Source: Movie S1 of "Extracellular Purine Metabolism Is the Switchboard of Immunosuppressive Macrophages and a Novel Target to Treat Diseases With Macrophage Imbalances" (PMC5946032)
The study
The authors differentiate human blood monocytes into macrophages with GM-CSF or M-CSF, activate them with different stimuli, and test how they affect CD4+ T cells from the same donor, with attention to the surface enzymes CD39 (degrades extracellular ATP) and CD73 (makes adenosine from AMP).

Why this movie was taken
It is part of live imaging of the first minutes of macrophage-T cell contact. The macrophage is M-CSF-differentiated, LPS + IFNγ-activated, CD39+CD73−, and loaded with a CD3 antibody that can trigger T cells. Green is CD39 antibody staining on the macrophage. The T cells carry the calcium sensor Fluo-4, shown in pseudocolour (the colour key is in the paper's figure, not in this file). Both are overlaid on brightfield. Single panel, 40× objective, 25°C, one frame per minute; the printed clock runs from −3 to 41 min, with zero at the initial contact between the T cell and the macrophage. No scale bar is given.

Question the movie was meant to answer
How are CD39 on the macrophage and calcium in the T cell distributed over time when the two cells meet?

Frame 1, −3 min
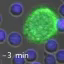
The macrophage is poised to deliver two messages to any T cell it touches. Its CD3 antibody, probably held by Fc receptors, can cluster the T cell receptor complex. In T cells generally, this activates Lck, ZAP-70 and PLCγ1, so IP3 empties calcium from the ER and ORAI channels then admit more from outside. Activated T cells also release ATP, which can sustain calcium entry through P2X receptors. CD39 would cut that ATP to AMP, and without CD73 the macrophage should convert little of the AMP to adenosine. The experiment asks whether CD39 redistributes toward the contact as T cell calcium changes.

Before the timed contact, the macrophage carries CD39 over its whole surface, in fine patches with a stronger rim, partly because membrane seen edge-on adds up. Most surrounding T cells are round and share a similar Fluo-4 display, probably resting calcium, though the missing key prevents certainty. One T cell already abuts the macrophage, flattened where they meet; CD39 is strong along that border and the T cell's Fluo-4 looks somewhat higher than its neighbours'. This may be an earlier encounter, and signal overlap could contribute. Another T cell lies against the lower flank without an obvious response.

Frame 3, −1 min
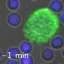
The T cells are still sampling the macrophage without committing to it. The one that was flattened against it separates within a minute and moves off, so that encounter was brief and never matured into a stable synapse. The macrophage keeps its strong CD39 rim on that flank after the T cell has gone. The earlier enrichment there therefore need not have been recruited by the contact, although a lingering effect is possible.

The surrounding T cells stay round and shift past the macrophage in broadly the same direction. This suggests passive drift of loosely settled cells more than active crawling, which in T cells generally needs a polarized shape and is slowed at 25°C.

Drift has now brought one T cell to the macrophage's upper flank and another close to its lower margin. The lower cell's Fluo-4 rises slightly, perhaps from a first touch by fine protrusions. But the T cell behind it, away from the macrophage, shows a similar level, so spontaneous variation is equally plausible.

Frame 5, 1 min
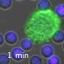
The macrophage is now being touched by T cells at three places: cells that drifted into range reach its upper, lower and lower-side margins. A mix of integrin adhesion and CD3 antibody binding could hold them, but these contacts are too new to show which will last. The upper contact is broadest, with both surfaces flattened along it, and the lower-side T cell overlaps the macrophage edge from time zero.

CD39 is strong along the upper contact and brighter than before beside the lower-side T cell. This may be early gathering of CD39-rich membrane or folds, but the upper rim was already bright, and overlapping membrane would add signal.

No touching T cell shows a calcium surge. CD39 signal spreads over the upper and lower-side T cells, but their Fluo-4 stays as low as in quiet unattached cells, so the tint there is overlapping macrophage membrane or blur and not a calcium response. The lower T cell's earlier Fluo-4 rise fades as it makes contact, and the highest levels are in T cells without an evident contact, which favours spontaneous variation. Receptor clustering may still be building, slowed at 25°C.

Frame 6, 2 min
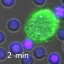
The T cell held at the macrophage's lower margin now appears to fire its first calcium response: its Fluo-4 display roughly doubles within a minute, across most of the cell body. It stays in place while neighbours drift, so it is probably anchored, and one to two minutes of touch could be enough for bound CD3 antibody to cluster its receptors and start store release and ORAI entry. A T cell now pressed against the upper-side flank also shows a raised level, but it was already high before this contact. An unattached T cell rises modestly too, so spontaneous activity or an unseen earlier touch remains possible.

CD39 shows no clear gathering at the responding lower contact, so calcium appears to rise first there. The upper rim stays CD39-rich although its T cell has separated, again arguing that contact need not cause that enrichment. The lower-side T cell has also moved off, so both of those touches were transient.

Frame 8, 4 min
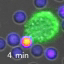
The T cell anchored at the macrophage's lower margin is driving its calcium well above that of any other T cell in view. Its Fluo-4 display climbs step by step each minute while the contact holds, which supports a real response over flicker. A rise sustained for minutes suggests ORAI entry has joined store release, as in other T cells whose receptors stay engaged. The signal peaks mid-cell instead of at the contact, as expected if calcium spreads through the cytosol, though the thicker centre also adds fluorescence.

Neighbouring T cells, even those beside the responder, stay low, so any ATP it releases isn't visibly triggering them; the trigger looks contact-dependent. The upper-side T cell has separated without a comparable climb.

CD39 now brightens slightly beside the responding T cell, perhaps as membrane starts to cup it, but overlap could contribute. The enzyme remains strongest on the opposite flank, so there is no wholesale recruitment yet.

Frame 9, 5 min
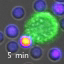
The responding T cell now seems to be settling into sustained calcium signalling. Its Fluo-4 level stays far above every other T cell's, and the highest-level region grows only slightly, so the steep rise has slowed. This could be the start of a plateau, with ORAI entry nearly balanced by pumps returning calcium to the ER and out of the cell; the peak lies below the top of the display range, so display clipping is unlikely to be hiding much further rise. The cell keeps its place at the macrophage's lower flank while neighbours beside it move away, supporting firm attachment.

Two T cells near it remain low and a third rises only modestly, so there is still no clear spread of activation. Another T cell has just reached the macrophage's upper margin without a calcium surge. T cells around the macrophage now shift in different directions, so the single passive drift I proposed is too simple.

CD39 still borders the responder without clear further accumulation and remains strongest on the far rim, so calcium has risen well ahead of any large-scale enzyme redistribution.

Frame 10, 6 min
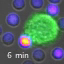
The responding T cell is holding its calcium high instead of climbing further, which strengthens the plateau reading. Its peak Fluo-4 region is similar or slightly smaller, a difference within frame-to-frame flicker. Continued receptor engagement probably keeps ORAI entry balanced against pumping by SERCA and PMCA. The cell hardly moves while the two neighbours on its outer side shift well away, so the macrophage is evidently holding it.

Those neighbours stay low as they leave, again giving no sign that activation spreads. The T cell that had reached the upper margin also separates without a surge, so brief touch isn't sufficient. Another, with already moderate Fluo-4, now abuts the upper-side flank; its level barely changes, so this contact hasn't yet triggered a clear response.

CD39-rich patches rearrange over the macrophage, probably through membrane ruffling or a small focus change, but without clear net build-up beside the responder. The opposite rim remains richest, so sustained T cell calcium still hasn't brought visible large-scale CD39 recruitment.

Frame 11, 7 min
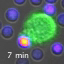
The macrophage appears to be reshaping toward the responding T cell. Its far flank pulls in slightly, and a CD39-bearing lobe now reaches along the T cell's near shoulder, where the margin was more rounded a minute ago. This is probably actin-driven protrusion that widens the contact and could engage more receptors with bound CD3 antibody, though a one-minute change could still be ordinary ruffling. The lobe carries patchy CD39 no brighter than the rest of the surface, so the enzyme may simply be arriving with the membrane. The opposite rim remains richest.

The responder's calcium stays on its plateau, with a slightly smaller Fluo-4 peak that is within flicker. It keeps its place while the T cells on its outer side shift past.

The T cell at the upper-side flank moves with the retracting macrophage edge, which suggests attachment, yet its moderate Fluo-4 doesn't climb. Adhesion alone therefore seems insufficient, or receptor triggering there is still too weak.

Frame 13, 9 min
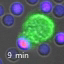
The responding T cell abruptly gives up more than half of its calcium signal, then holds a lower but still raised level. Its Fluo-4 drops within the first minute and steadies in the next, while other T cells stay similar, so bleaching is unlikely to explain it. The preceding plateau had been flat, so this is a sharp step and not a gradual fade. Store emptying, ORAI inactivation and calcium pumping could produce such a two-phase response, with continued receptor engagement supporting the remaining signal. CD39 removing ATP, and so weakening P2X entry, is possible but untested here, and CD39 hasn't risen at this contact as calcium falls.

The T cell changes shape as its calcium steps down: its signal-bearing body, close to round before, becomes an oval flattened along the macrophage. This probably reflects spreading of the contact by both cells, with the macrophage keeping its lobe along the T cell's near shoulder. CD39 patches become coarser across the half facing the responder, perhaps through ruffling or a focus change. The opposite rim stays rich, so directed recruitment remains unproven.

The upper-side T cell has separated without a surge, so its attachment was transient. A low-calcium T cell now reaches the lower margin and remains quiet.

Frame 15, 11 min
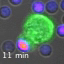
The responding T cell's calcium is climbing again, but only partway: it regains about a third of what it lost in the earlier drop. Fluo-4 stays at the reduced level for another minute, then rises clearly across the cell centre while other T cells show no matching increase. An early peak followed by a lower level therefore still describes the response, with fluctuations on top, perhaps as store release and ORAI entry alternate with pumping, or as new receptors engage. The rebound argues against CD39 steadily shutting the signal down by removing ATP at this stage.

The macrophage keeps thin CD39-bearing membrane along both shoulders of the responder, which stays flattened against it, and tapers toward the contact as its adjacent flank draws in. That may be traction or continued cupping. CD39 stays sparse in these extensions, while the opposite rim forms a thicker, bright crescent, so the enzyme isn't visibly concentrating at the contact.

A moderate-Fluo-4 T cell slides along the upper margin in step with its neighbour without a rise, suggesting it isn't captured. A T cell passing beside the responder also stays quiet.

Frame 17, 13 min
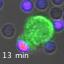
The responding T cell is letting its calcium slip again, so the rebound was brief. Its Fluo-4 peak shrinks over two consecutive minutes, while the moderate-level T cells nearby show no matching fall. The cell stays attached and well above them, so receptor engagement probably still supports some calcium entry as pumping gains ground. This fits a fluctuating response, although one large peak and one small rebound don't establish regular oscillation.

The macrophage shifts its bulk toward this contact: its upper edge draws back, and patchy CD39 membrane fills more of the base beside the responder. Local CD39 therefore rises modestly, perhaps carried along with cortex and membrane, or through refocusing. The far rim remains richest, so selective recruitment is still unproven.

A moderate-Fluo-4 T cell now meets that CD39-rich rim, and a quiet one touches the lower flank; neither surges yet. The T cell at the upper margin leaves unchanged, confirming it wasn't captured.

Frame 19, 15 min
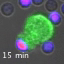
The responding T cell is holding its calcium at the reduced but still raised level: its Fluo-4 peak dips slightly, then returns to where it was, so the last decline has stopped. Continued receptor engagement is probably keeping ORAI entry roughly balanced by pumping. The cell stays anchored while neighbours shift.

The macrophage keeps remodelling around this contact. Its CD39-bearing membrane folds and bulges over the T cell's inner shoulder, then settles into a fuller base set off from the main body by a slight waist, probably through actin-driven ruffling and cupping. CD39 now covers this base more evenly, but the far rim is still richer, so delivery with the moving membrane remains the simpler reading.

The T cell at that rim slides along it without a surge, so rich CD39 and brief touch don't ensure triggering. The one at the lower flank rises modestly. This could be early receptor signalling, but an unattached T cell above rises too, so spontaneous fluctuation is equally plausible.

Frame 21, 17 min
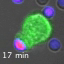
The responding T cell holds its calcium on the reduced plateau for another two minutes, so the macrophage is probably still engaging enough receptors to keep entry matched to pumping. The pair shifts sideways together while other T cells move in different directions, which suggests the two are mechanically coupled.

The macrophage smooths out the waist I described and now tapers continuously into the contact, as if its cortex were being drawn toward the T cell by traction or spreading. CD39 fills this taper quite evenly, but the rounded lobe at the T cell's outer shoulder stays CD39-poor, perhaps a thin fold or bleb. The far rim is still richest, so CD39 hasn't visibly polarized to the contact.

The T cell at the lower flank detaches and its Fluo-4 falls back within the first minute. Its small rise was therefore transient: weak triggering lost with contact, or fluctuation. The T cell at the CD39-rich rim slides onward and dims slightly, again without a surge.

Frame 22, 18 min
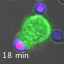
The macrophage is extending its thin membrane lobe around the responding T cell's outer shoulder. The lobe broadens within a minute and merges smoothly with the macrophage flank, carrying only faint CD39. Growth along the T cell favours an actin-driven fold or cup over the bleb I also considered, though an expanding bleb isn't excluded. The macrophage's upper edge draws back slightly as this happens, perhaps because cortex and membrane are still being pulled toward the contact.

The responder stays anchored with its calcium raised. Its Fluo-4 peak shrinks slightly, within the flicker seen before, so the plateau probably persists. CD39 remains sparse in the new fold and richest along the far rim, so even a widening contact shows no selective recruitment.

A moderate-Fluo-4 T cell, probably the one sliding along the rim, now sits at the macrophage's top without a surge, and a quiet T cell reaches the far flank unchanged. Neither is visibly triggered.

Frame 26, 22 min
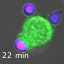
The macrophage withdraws most of the lobe it had extended over the responding T cell's outer shoulder, while CD39 builds up at the contact itself. The lobe narrows over about two minutes and remains as a small, CD39-poor knob. This corrects my picture of a steadily widening cup: the fold was transient, either a ruffle folding back or a bleb being retracted by contracting cortex. The contact survives this loss, so firm attachment doesn't depend on that fold.

The macrophage's base beside the T cell fills out with patchy CD39, which rises by more than a tenth there while the cell body barely changes and the far rim becomes less continuous. The contact side has thus caught up with the far rim after starting well below it. This may be early redistribution toward the synapse, by cortical flow or delivery with new membrane, although a thicker base would add signal too.

The responder's calcium stays on its reduced plateau, its Fluo-4 peak varying only within flicker, so enough receptors probably remain engaged to sustain entry.

The top T cell slides along the margin with a slight late Fluo-4 rise. The quiet far-flank T cell leaves, then touches again higher up without surging, so renewed contact alone hasn't triggered it.

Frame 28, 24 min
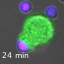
The macrophage is again pushing membrane around the responding T cell, and this time the membrane carries CD39. The small knob left at the T cell's outer shoulder broadens over two minutes and fills with patchy CD39, while the base also thickens at the inner shoulder, so the T cell is flanked on both sides. Between the shoulders CD39 now forms a bright band along the interface, richer than the cell's average and above the far rim, which becomes thinner and more even. The front-to-back gradient seen at the start has therefore begun to reverse. Renewed actin-driven cupping could bring the enzyme along with bulk membrane, and thicker folds would add signal, so selective recruitment is plausible but not proven.

The responder's Fluo-4 rises slightly, then loses its highest-level core in the last minute while staying raised. CD39 arriving as calcium falls is suggestive, but similar dips came earlier without it, and one frame can't establish a decline.

The top T cell drifts off, its slight rise undeveloped. The quiet T cell dims briefly, recovers and slides up the rim untriggered.

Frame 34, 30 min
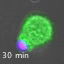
The macrophage now concentrates CD39 along its interface with the responding T cell. A bright band lines the whole contact and becomes the richest part of the cell surface, while the far rim, richest at the start, thins to below average. At first the whole macrophage brightens, but from about 28 min the band stays bright as the rest dims, so overall intensity alone can't explain it. Cortical flow or retention of CD39 at the synapse could produce this; folded membrane packed against the T cell could contribute. The separate shoulder folds smooth into a continuous taper ending on the T cell, probably as cortical tension and adhesion settle the contact.

The T cell steps down to lower calcium over the same minutes. Its Fluo-4 regains a high core for a single minute, perhaps a short burst of store release or ORAI entry, then settles about a third below the plateau it held before, still above its resting level. The drop I saw as CD39 arrived was thus the start of a net decline. Removal of ATP by local CD39 could weaken P2X entry, but bleaching, fading receptor signals, or ORAI channels leaving the synapse are alternatives; in Jurkat cells on antibody-coated beads Orai1 stays there only briefly (PMC8583858).

The other T cells leave the upper margin without surging, so only the firmly held cell shows a sustained response.

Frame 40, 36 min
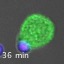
The responding T cell is lowering its calcium further while staying attached. Its Fluo-4 core shrinks by about a quarter from 30 to about 34 min and then only flickers at a level that moderate unattached T cells also reach. The fall begins before an apparent focus shift near 34 min, so refocusing can't explain all of it, but no T cell stays in view throughout to control for bleaching. Receptor signalling may be weakening, or pumps may be outpacing ORAI entry. Loss of ATP to CD39 remains possible but untested.

The macrophage keeps its CD39-rich band along the interface through about 33 min, even as its whole surface dims. Near 34 min it broadens and rounds, absorbing its taper into a wide base along the T cell's inner side, probably as cortical tension relaxes and membrane spreads. CD39 then looks more even, the stronger patch at the outer shoulder gives way to a CD39-poor notch, and the band beside the T cell weakens without disappearing. Because edges and outlines change sharpness in the same minute, part of this loss may be refocusing. A faint CD39-poor outline around the T cell could be a thin fold, though refocusing could reveal it. An arriving T cell hasn't touched the pair.

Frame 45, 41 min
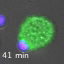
The macrophage again concentrates CD39 at the T cell, more strongly than before relative to the rest of its surface. It draws back into a taper ending on the T cell, and CD39-bearing membrane fills the outer-shoulder notch within the first minute. The faint outline around the T cell vanishes as the macrophage's edges blur, so refocusing probably explains part of that first change. CD39 at the contact then keeps gaining on the cell body over the next four minutes, to about 1.3 times its level, with bright inner and outer shoulders and no comparable rise along the far rim. That steady growth favours real enrichment at the synapse, though folded or overlapping membrane could add to it, and CD39 still covers the whole cell.

The responding T cell holds only a small remainder of its calcium response after about 40 minutes of contact. Its Fluo-4 flickers at a low level with a slightly stronger core at the end, above its own level before contact but within the range of moderate unattached T cells. Weak receptor signalling may continue, yet the display can't prove it. Calcium rose long before this CD39 pattern and has now fallen under it, but it doesn't fall further as CD39 gathers in these minutes, so the order alone can't show that the enzyme ends the response. A passing T cell with moderate Fluo-4 never touches the macrophage, so raised signal alone doesn't prove triggering.

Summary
The macrophage carries a CD3 antibody that can cluster T cell receptors. In T cells generally, this releases stored calcium and opens ORAI channels; ATP released into the synapse adds calcium entry through P2X receptors (PMC7550529), and CD39 degrades that ATP. Several T cells touch this macrophage, but only the one held at its lower margin responds strongly. Its Fluo-4 signal rises at about 2 min, peaks around 5–7 min, loses more than half by 8 min as the cell flattens against the macrophage, and partly rebounds at 11 min. It then fluctuates around a reduced plateau until about 23 min, and steps down between 24 and 31 min to a low level that persists to 41 min, above its own pre-contact level but close to some unattached T cells. Bleaching may contribute.

The macrophage reshapes from 7 min, pushing transient lobes along the T cell's shoulders and tapering into the contact. CD39 starts richest on the opposite rim. The contact side catches up by about 21–22 min, and from about 24 min a CD39-rich band lines the interface. It weakens at 34–36 min, when the cell rounds and focus shifts, then returns and is strongest relative to the rest of the cell at 41 min.

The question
The two signals follow opposite courses. T cell calcium rises across the cell body within minutes (2–5 min) while CD39 remains richest on the far rim, so the rise doesn't require CD39 at the contact. CD39 then gradually enriches at the synapse, reaching about 1.2 times the level of the cell body at 31–33 min and 1.3 times at 41 min, while the far rim loses its dominance. The enrichment is moderate and never exclusive, and folded membrane, focus and overlap could add to it. In the companion movie of the same kind of pair (Movie S2), described as lacking enrichment, contact CD39 stays at or below the body level and calcium stays near its peak for over 30 min. That contrast fits CD39 at the synapse limiting calcium, and suggests bleaching alone needn't cause a fall this large if illumination was similar. But these are single pairs, the S2 cell also responded more strongly from the start, and the largest drop here (7–8 min) came before enrichment. Whether CD39 lowers calcium needs enzyme inhibition.

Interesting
1. The responder engages the macrophage's CD39-poor side, which later becomes its CD39-richest, whereas T cells touching the initially rich rim don't surge. The macrophage may have a polarized surface with uneven triggering ability, or the other contacts may simply be too brief. Confidence in the reversal is good, in the link to triggering low. Imaging the CD3 antibody and CD39 together across many pairs, matched for contact duration, would test this.

2. Some shoulder lobes carry little CD39 (11, 18 and 22 min), and later ones contain more. The enzyme may enter new folds after they form, or thin membrane may just look dim. I'm confident about the lobes, less so about exclusion. A membrane dye would give CD39 per unit membrane, and actin imaging would separate ruffles from blebs.

3. The responder's calcium falls in two stages without detaching: a sharp drop at 8 min, and a slower one at 24–31 min as CD39 gathers. The first could be store depletion or ORAI inactivation, the second loss of ATP, fading receptor signals or ORAI channels leaving the synapse. The stages are visible; their causes aren't. Faster ratiometric imaging, ORAI or P2X blockers, and CD39 inhibition could distinguish them.

